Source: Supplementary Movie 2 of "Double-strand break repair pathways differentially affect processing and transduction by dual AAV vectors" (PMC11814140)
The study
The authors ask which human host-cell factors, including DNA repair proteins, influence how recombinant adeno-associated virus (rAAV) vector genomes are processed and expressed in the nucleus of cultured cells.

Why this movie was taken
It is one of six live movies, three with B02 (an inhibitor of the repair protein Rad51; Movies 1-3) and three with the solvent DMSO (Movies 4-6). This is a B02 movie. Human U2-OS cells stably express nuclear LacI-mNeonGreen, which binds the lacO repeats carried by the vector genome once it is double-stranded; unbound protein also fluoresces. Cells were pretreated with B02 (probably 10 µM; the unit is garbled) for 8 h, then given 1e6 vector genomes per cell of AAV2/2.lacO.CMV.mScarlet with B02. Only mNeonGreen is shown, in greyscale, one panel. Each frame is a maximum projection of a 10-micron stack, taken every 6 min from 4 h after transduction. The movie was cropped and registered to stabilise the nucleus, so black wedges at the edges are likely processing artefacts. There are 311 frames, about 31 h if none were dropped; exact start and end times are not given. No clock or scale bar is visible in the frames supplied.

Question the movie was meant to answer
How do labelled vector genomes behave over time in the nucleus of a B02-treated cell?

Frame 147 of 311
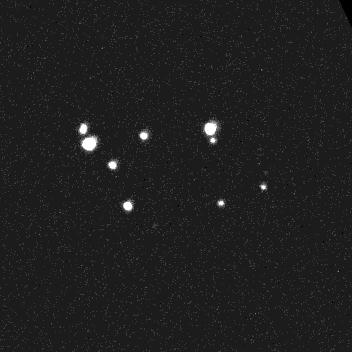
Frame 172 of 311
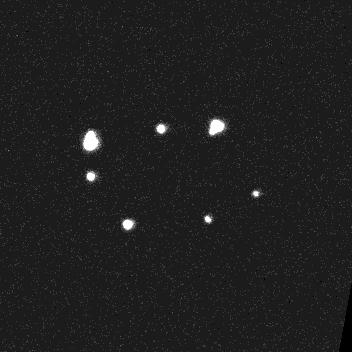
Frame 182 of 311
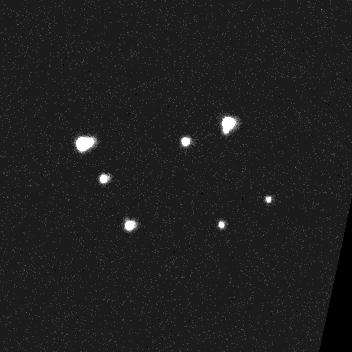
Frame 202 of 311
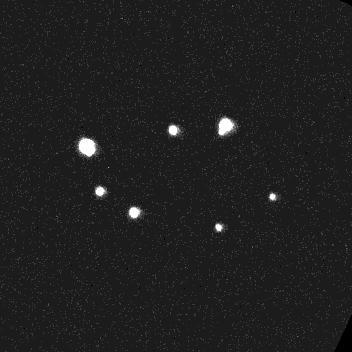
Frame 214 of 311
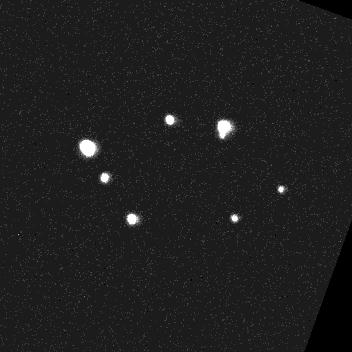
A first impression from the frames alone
Joined vector sites keep a pivoting lobe for many hours instead of rounding up. Seen: the pair reaches the first leader by about frames 147-151. The composite is lobed or pear-shaped at 160, 172, 182, 231, 235, 275, 276 and 284, with the lobe facing different ways, and compact at 195, 228 and 257. Rounding is therefore reversible. Established: liquid droplets that fuse normally relax to a sphere and stay round. Inference: the parts are probably joined by a flexible DNA or protein link, or held in adjoining chromatin, so a site counted as one may hold separable genome clusters. Tetrameric LacI could itself bridge lacO arrays. Saturation and projection hide the interior.

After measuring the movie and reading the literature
Some joined vector genome spots stay two-part
In two of six followed mergers of glowing vector-DNA clusters, the joined spot looked two-part, on and off, for about 8 to 15 hours with its bump pointing different ways, while the other four became mostly or fully round.

In this B02-treated nucleus, labelled vector genomes gather into a few bright foci. At about frame 147 two small foci join each other, and by 151 they touch the largest focus, L1. The product is lopsided.

The lobe is real. L1 needed two components in 1 of 23 sampled frames before contact, then in 17 of 18, 9 of 18 and 11 of 18 frames over the next three periods. The fit allows for display clipping. Its lobe direction changes by about 220 degrees between frames 156 and 201, while the whole set of tracked foci turns by less than 8. Registration or whole-nucleus rotation in the plane does not explain this. Local chromatin rotation was not excluded.

The title needs narrowing. L1 becomes more compact over about 4.5 h, shows a lobe again at 263-290, and ends near round. Of six mergers followed by eye, two kept a two-part outline, with compact intervals, for about 8 h or more: L1 and a pair in Movie 3, two-part in 23 of 27 sampled frames including the last. Four became mostly or fully round: L2 after many lobed hours, a second merger in Movie 3, one in Movie 1 and a small one in DMSO Movie 4. The two lasting cases are both B02, but the DMSO movies offered no matched large merger, so no drug effect can be drawn.

The mechanism is untested. Two attached clusters with separate cores, turning in depth, is my preferred reading for the two lasting cases. A test for tumbling was negative in L1 and positive in L2. A slowly relaxing gel deformed by chromatin remains possible, and a lobe hidden along the viewing axis cannot be told from true rounding in projections. The link, whether joined DNA, LacI or chromatin, is unknown.

The authors say contacts either split or merge irreversibly into one focus, read as covalent linkage. I found no account of lasting lobes in the text searched or in Fig. 4; the other figures were not opened. The nearest precedent is herpesvirus compartments, which coalesce while genomes keep their own territories. What is new is narrow: two live examples with non-replicating vector genomes. Unsaturated stacks and two-colour arrays would decide whether a joined focus is one mixed mass.

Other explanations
1. Slowly relaxing gel-like body, deformed by chromatin (about 20%). For: L1 protrusion falls over about 4.5 h; four of six mergers rounded. Against: lobe re-appears in L1 at 263-290 and in Movie 3 after 276 and 294; surface tension alone would not do this. Needed test, bleaching recovery, cannot be run.
2. Overlap at different depths, unjoined (about 7%). For: projections only. Against: contact for about 160 frames (L1) and 78 (Movie 3) with changing angles. Needed test, z-stacks, unavailable. I did not compare the Movie 3 pair with unjoined neighbours for co-movement.
3. A different focus supplies the late L1 lobe (about 5-10% for that lobe). Lobe identity was not tracked through round frames. No incoming focus is seen at 257-275, but one arriving along the optical axis would be missed.
4. Local rotation or deformation of chromatin around L1. Global in-plane rotation is under 8 deg, but several foci shift by tens of pixels, so local rotation was not excluded.
5. Saturation or registration artefact alone (about 2%): round pre-contact L1 under the same clipped fit, 1/23.
6. Real rounding and reopening versus a lobe hidden along the viewing axis: unresolved. 'Rounding is reversible' is not established.
7. Tetrameric LacI bridging: untested; I did not check which LacI variant was used.

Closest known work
Nearest: PMC6546242 (opened at passages). HSV-1 replication compartments move and coalesce, but each genome keeps its own territory even where they intersect, with limited DNA mixing. Same idea of joined bodies with separate contents; differs in replicating herpesvirus and two-colour FISH.
PMC11814140 (source, opened at passages): same movies; irreversible merger into one focus; lobes not described.
PMC9147375 (opened at passages): early HCMV pre-compartments regain roundness after fusion, later ones lose it.
PMC10222864 (opened at passages): LacI/lacO labelling of AAV DNA; lobed mergers not described in passages read.
PMC8613291 (search opening only): chromatin slows nucleolar coalescence, in modelling.
Left as new: two live examples of a long-lasting two-part merger of non-replicating rAAV genome foci.

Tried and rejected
Global lobed-blob counts were confounded by nuclei and nucleoli and not used. Outline lobe angle is noise on round spots, so angles are kept only where the two-component fit wins; that leaves gaps through round frames. Tumbling test negative in L1, positive in L2. Total fluorescence unusable for mass balance (clipping, fading). Separations below about 6 px, or with a weak second component, unreliable: also seen in round controls. Movie 3 before contact: 1/11 two-part, at frame 225 just before joining. The second Movie 3 merger gave isolated two-part fits at 261-264 after round ones. No drug comparison claimed. My first draft called the tracked constellation 'the other spots'; it included L1 and L2.

